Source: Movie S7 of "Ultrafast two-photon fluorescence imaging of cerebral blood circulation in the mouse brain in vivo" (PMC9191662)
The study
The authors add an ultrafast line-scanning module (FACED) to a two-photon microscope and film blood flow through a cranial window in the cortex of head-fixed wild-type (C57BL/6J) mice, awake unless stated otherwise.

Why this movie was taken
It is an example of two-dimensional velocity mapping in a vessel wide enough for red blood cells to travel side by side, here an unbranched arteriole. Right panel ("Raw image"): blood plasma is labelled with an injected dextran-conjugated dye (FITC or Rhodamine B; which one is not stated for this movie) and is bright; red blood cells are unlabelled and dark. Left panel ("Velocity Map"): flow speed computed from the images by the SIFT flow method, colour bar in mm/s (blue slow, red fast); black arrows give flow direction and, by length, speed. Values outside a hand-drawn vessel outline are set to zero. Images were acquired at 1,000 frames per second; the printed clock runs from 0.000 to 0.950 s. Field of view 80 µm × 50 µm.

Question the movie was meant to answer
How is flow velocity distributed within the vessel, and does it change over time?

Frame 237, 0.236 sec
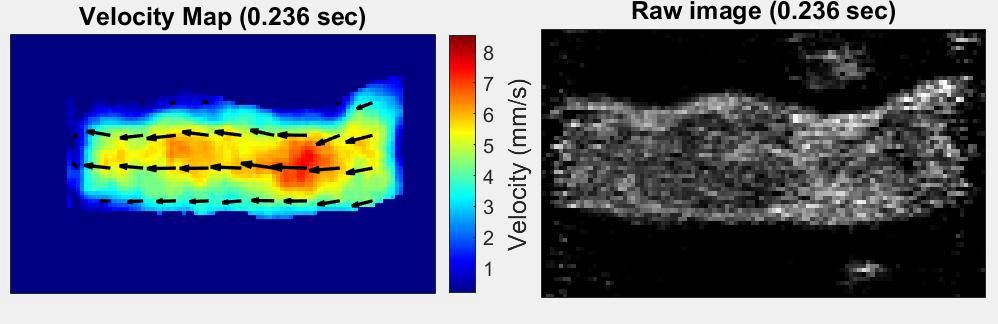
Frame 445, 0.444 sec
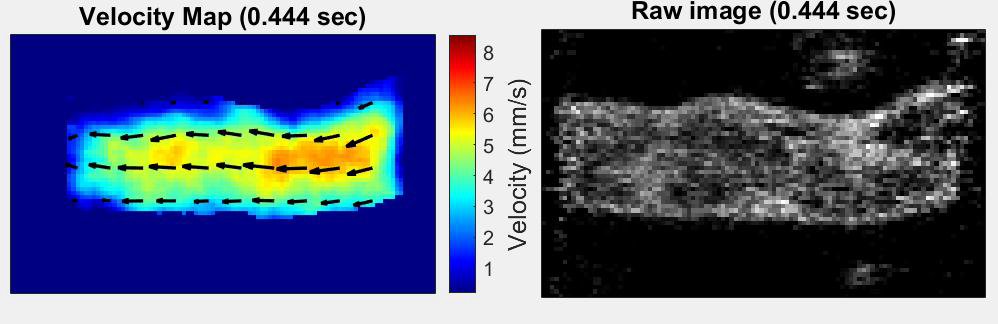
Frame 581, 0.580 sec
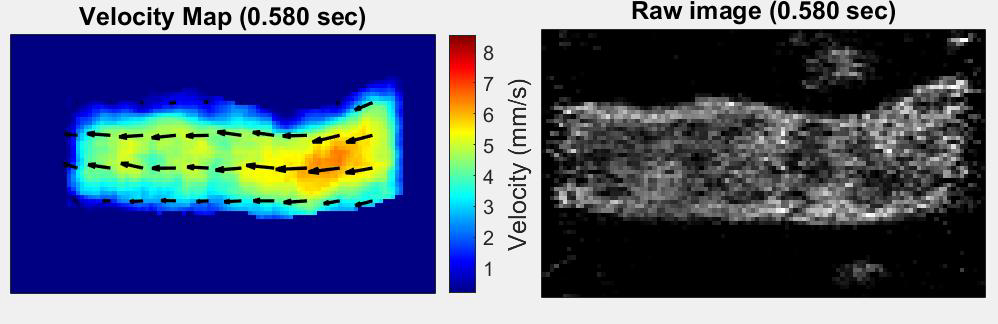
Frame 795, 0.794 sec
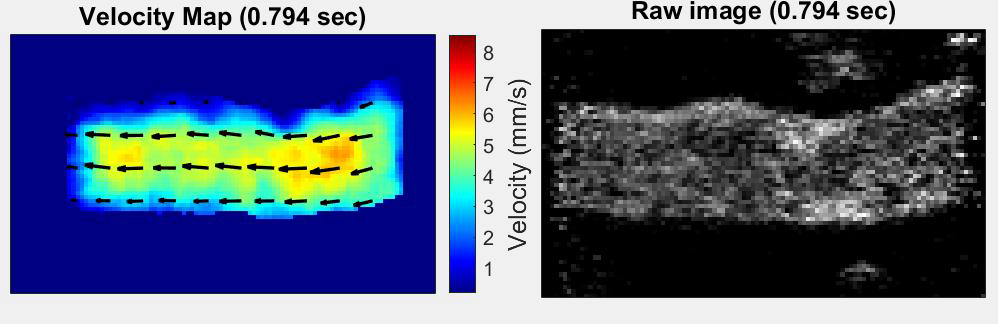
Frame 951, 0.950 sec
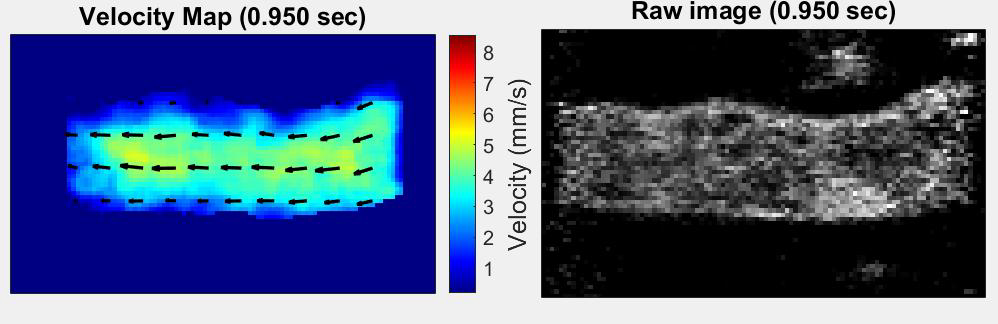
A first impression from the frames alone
A stationary step in plasma brightness and red-cell texture sits mid-vessel, close to the recurring break between the two fast lobes. Seen: upstream of mid-segment the lumen is often brighter and coarser, and downstream dimmer and finer, for example at 0.216, 0.236, 0.324, 0.652, 0.704, 0.760 and 0.794 s. The boundary stays in roughly the same place by eye. The velocity map often has a slow gap nearby, as at 0.162, 0.732 and 0.794 s. Known: blood moving about 4–7 µm per millisecond would carry any packing gap out of view in tens of milliseconds, so a boundary that keeps its place needs a fixed cause. Inference: tilt of the vessel through the focal plane, uneven illumination or detection along the scan axis, or an overlying vessel could produce it; a standing change in red-cell distribution past the indentation is the biological alternative. It offers a better-specified explanation than random packing for speeds that fail to scale along an unbranched tube. The notes missed it.

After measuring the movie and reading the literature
A fixed mid-vessel brightness step, probably from the scanner
In one filmed brain arteriole a brightness boundary really does stay in the middle of the vessel, but it probably reflects the microscope's uneven scan columns and their correction, not the blood, while the slower stretch beside it lies where the vessel is wider.

The decisive tests, moving the field or reading the unnormalised stack, cannot be run, and this is one vessel in one movie. The cause below is therefore inferred.

Blood crosses this field in about 20 ms, so a boundary that stays for a second needs a fixed cause. The brightness difference does stay: the upstream core is brighter in 458 of 476 frames, from time zero. The texture part is narrower than described. Grain is larger upstream in 471 of 476 frames, but once divided by brightness in only 152. Noise forms several bands and falls back at columns 62-68, so this is not one clean step.

Is it tied to the blood or to the scanner? The vessel slopes slightly, which allows a test. A boundary across the vessel should lean by -0.124 columns per row; the variance edge leans by 0.042 (-0.007 to 0.091), which fits a scan column. Noise also rises at both field edges while mean brightness stays flat, and the cell-poor lower rim brightens with the core. The Methods say that foci are uneven and that Fig. 5C, the same data, was normalised column by column. Against a simple gain step, the upper rim scales poorly, the brightness edge itself is too noisy to give a direction, and noise-subtracted red-cell contrast rises 1.10-fold at the boundary within a gradual rise along the field. A later paper on this type of microscope reports power and effective aperture changing along the line, a sufficient but untested reason. My specific idea, that the reference rows cut the scalloped wall, gives the right size only with rows chosen afterwards, and a blind version failed.

The slow gap is a separate matter. The bulge is slower than the indentation in 476 of 476 frames, and slower than both sides in 331. An independent tracker sees the dip, without loss of correlation there, and its depth does not follow step strength (r 0.04). Its minimum lies near the widest part, as continuity would give, but the match is loose: shifted profiles do as well in 8 of 53 cases for SIFT and 1 of 13 for the tracker, and speed stays low just upstream of the bulge. The paper's SIFT check does not show along-vessel profiles.

So the first reader's fixed boundary and artefact guess stand, the biological alternative is unlikely, and the link to the velocity break is not supported. Similar column bands appear in the other four velocity movies, weakly in S8. Packing should not be read from displayed brightness in this movie.

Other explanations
1. Standing change of red-cell distribution past the indentation (about 8% as cause of the step). For: structured contrast rises 1.10 across it. Against: edge follows the scan column and not the vessel cross-section; core and lower rim brighten together.
2. Tilt through focus or focus quality changing along the array (about 10% as main cause; about 50% as contributor to the gradual contrast rise). For: gradual rise; FACED 2.0 reports falling power and rising effective NA along the line. Against as main cause: the local noise jump is not gradual. Untested: no z-stack.
3. Overlying microvessel (about 10% as contributor). For: bright spots above and below at about columns 62-80, and white noise/mean is lowest at 62-68. Against: no autocorrelation at 2-80 ms, which excludes slow fluctuation but not a steady glow.
4. Step makes SIFT fail and so makes the gap (about 7%). For: SIFT penalises displacement and reads below the independent estimate at 13 of 14 positions. Against: the independent tracker shows the dip; correlation is 0.32-0.34 at columns 40-60; gap depth is unrelated to step strength frame by frame (r 0.04, p 0.38). The tracker used displayed frames.
5. Chance packing (<2%): 458 of 476 frames.

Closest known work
Nearest: PMC9191662 (source paper, opened): states the cause invoked here. Left over: that the correction leaves a fixed band in this movie.
PMC13441978, FACED 2.0 (opened, passages around search words): uneven excitation, gradual power fall and NA rise, display normalisation, offset against noise amplification. Same instrument class; differs in optics, samples and normalisation rule.
Not opened, search openings only: PMC10804314, PMC8766855 (flat-field, vignetting), PMC11058301 (stenosed microvessel model).
Nothing biological is left as new; the bulge-speed relation is ordinary continuity.

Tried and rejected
My first report said that contrast has no jump at column 53 and treated noise as a sustained step; a check contradicts both, and they are corrected. First velocity decode used wrong coordinates, redone in a check. Free choice of any 10 rows gives CV 1.2% but has too much freedom. Blind ten-row geometry model failed. Core brightness against upper-wall height r 0.59 is reached by 1 of 78 shifts, but this test does not show mechanism. SIFT speed against width over the whole field is weak under shifts (8 of 53). Variance/mean split-half in other movies is not diagnostic.

